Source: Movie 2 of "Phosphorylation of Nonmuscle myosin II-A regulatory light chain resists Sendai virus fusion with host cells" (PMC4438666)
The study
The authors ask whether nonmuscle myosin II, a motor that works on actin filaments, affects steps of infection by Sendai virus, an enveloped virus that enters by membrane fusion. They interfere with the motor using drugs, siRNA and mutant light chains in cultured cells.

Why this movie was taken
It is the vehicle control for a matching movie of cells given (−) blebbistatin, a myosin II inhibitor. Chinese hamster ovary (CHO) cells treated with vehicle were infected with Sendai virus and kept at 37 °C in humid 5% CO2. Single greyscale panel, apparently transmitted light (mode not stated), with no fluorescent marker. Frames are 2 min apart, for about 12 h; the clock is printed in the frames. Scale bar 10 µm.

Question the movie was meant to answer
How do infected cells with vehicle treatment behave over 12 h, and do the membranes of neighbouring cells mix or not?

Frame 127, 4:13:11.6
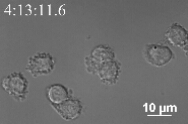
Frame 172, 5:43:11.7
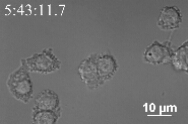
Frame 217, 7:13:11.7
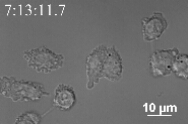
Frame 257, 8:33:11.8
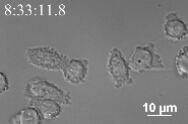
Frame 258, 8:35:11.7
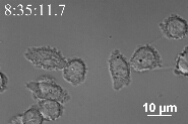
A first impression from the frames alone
Sister-cell tethers last many hours after cytokinesis; infection might delay abscission. Seen in frames: a fine straight strand joins the right-hand sisters from about 4:00 to 9:53, after their 3:21 furrow. A fainter one joins the central sisters from about 8:45 to near 12:00, after their 3:11 furrow. A third joins the lower pair from about 6:35 to 8:13. The strands swing with the cells, which fits suspended threads better than trails fixed to the dish. Established knowledge: midbody bridges are usually cut by ESCRT machinery within a few hours, ALIX helps recruit that machinery, and the Sendai virus C protein binds ALIX, although its importance for budding is debated. Inference: viral use of ALIX could slow the final cut. Poor adhesion, light stress, normal late abscission in CHO cells or retraction fibres could also explain the strands. The central strand is only traceable long after division, so its continuity since 3:11 is not shown.

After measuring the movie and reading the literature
Thin threads join cells, but not only sisters
In one movie of virus-infected cells, thin suspended threads join three pairs of sister or probable sister cells for up to hours, but one pair that are not sisters is joined in the same way after touching, so the threads are not evidence that the virus delays the final cut of cell division.

No uninfected movie and no midbody, actin or content marker exists, so neither the cause nor the kind of thread can be tested here.

The threads are real in 3 of 3 named pairs. After the right-hand mother divides at frame 101, a thin straight strand appears as the daughters part at about frame 127 and is last detected at frame 296. It is found in 61% of 174 gap frames, against 2%, 2% and 17% in three null pairs, and swings with the cells, so it is suspended. The faint central strand is one wandering line from about frame 263 to 353, well above a scrambled null. The lower strand is found in 80% of 50 gap frames, but those cells are only probable sisters.

Delayed abscission is not supported. First, 1 non-sister pair is joined in the same way. The lower right daughter and a third cell form a broad link that breaks at about frame 186; open gaps follow at 190 and 192-193; they meet again, and a new straight strand is drawn out from about frame 244. The detector finds that later strand in 27 of 39 frames, but was positive in 3 of 10 frames during the supposed break and missed the earlier broad link (1 of 12), so the break rests on images. Second, continuity from division is shown in 0 of 3 pairs. The right sisters press together at frames 151-162 (0 of 12 detections), and the attachment point moves. The central sisters' early gaps are too narrow to judge: an artificial strand there was never found, so they count for neither side. Third, the left sisters, divided at about frame 57, score 2 of 48 at frames 190-237, whereas artificial strands as bright as the clear right one score 39 to 44 of 48; a faint strand would be missed. No bead lies inside the strands measured.

In favour of a bridge, the right strand emerges at the former furrow at first separation. It may be an ordinary late bridge.

The blebbistatin movie shows fine threads between neighbours, by eye only. The source paper uses the movies for membrane mixing; its text, supplement and viewed figures report no threads. Nanotubes drawn between parting cells, nanotube-like links in related infections and abscission lasting many hours after loss of adhesion are published.

Best reading (inference): tethers drawn between cells that touch and part, with the right strand possibly a late cytokinetic bridge. A viral block is not excluded but about 3% likely.

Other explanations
1. Right strand is an ordinary late cytokinetic bridge, perhaps slowed by weak adhesion (about 45% for that pair; can coexist with the best explanation). For: appears at first separation. Against: 0/12 detection while the cells press together at 151-162, so continuity is not shown; the attachment later lies on the other side of D; no bead, though one at a cell edge would be hidden.
2. Sendai virus slows abscission through ALIX (about 3%). Only plausibility favours it. Against: no control, a non-sister strand looks alike, left sisters lack a bright strand.
3. Virus-promoted nanotubes (about 10%): related viruses do this; no mock control or marker here.
4. Trails fixed to the dish (about 5% for right and central strands): they move. Less certain for the lower strand, whose direction changes little.
5. Artefact (<2%): null pairs 2%, 2% and 17%.

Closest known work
All opened by passages, not in full.
Nearest: PMC6627088, Type II nanotubes grow as neighbouring cells move apart; PMC13237313 and PMC10904554, nanotubes formed by cell dislodgement; the latter says nanotubes lack a midbody. Same: thread after contact and parting; differs: other cells, with markers.
PMC5823655: abscission takes many hours in fibroblasts replated after suspension, depending on matrix stiffness; differs: no virus, has markers.
PMC10904554 and PMC6023113: nanotube-like links with PIV5, and Newcastle disease virus in the former.
PMC3602193: HPIV1 C protein binds ALIX; ALIX's role in Sendai release is called controversial.
Left as new: only that such threads occur in this Sendai-infected CHO movie. Ten searches found no test of Sendai infection on abscission time.

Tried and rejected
First line detector (+/-9 px) missed off-axis attachments, so widened. Eight-frame stacks of the central strand disagreed between blocks; kymograph used instead. Central-pair gap as evidence of a cut: rejected after artificial strands were not detected there. Left-pair negative: kept only for strands of amplitude about 4 or more. D-R break: detector 3/10 positive at 186-195, so the break rests on images. U-R null 17% is high, perhaps from the real U-D strand or cell edges (inference).

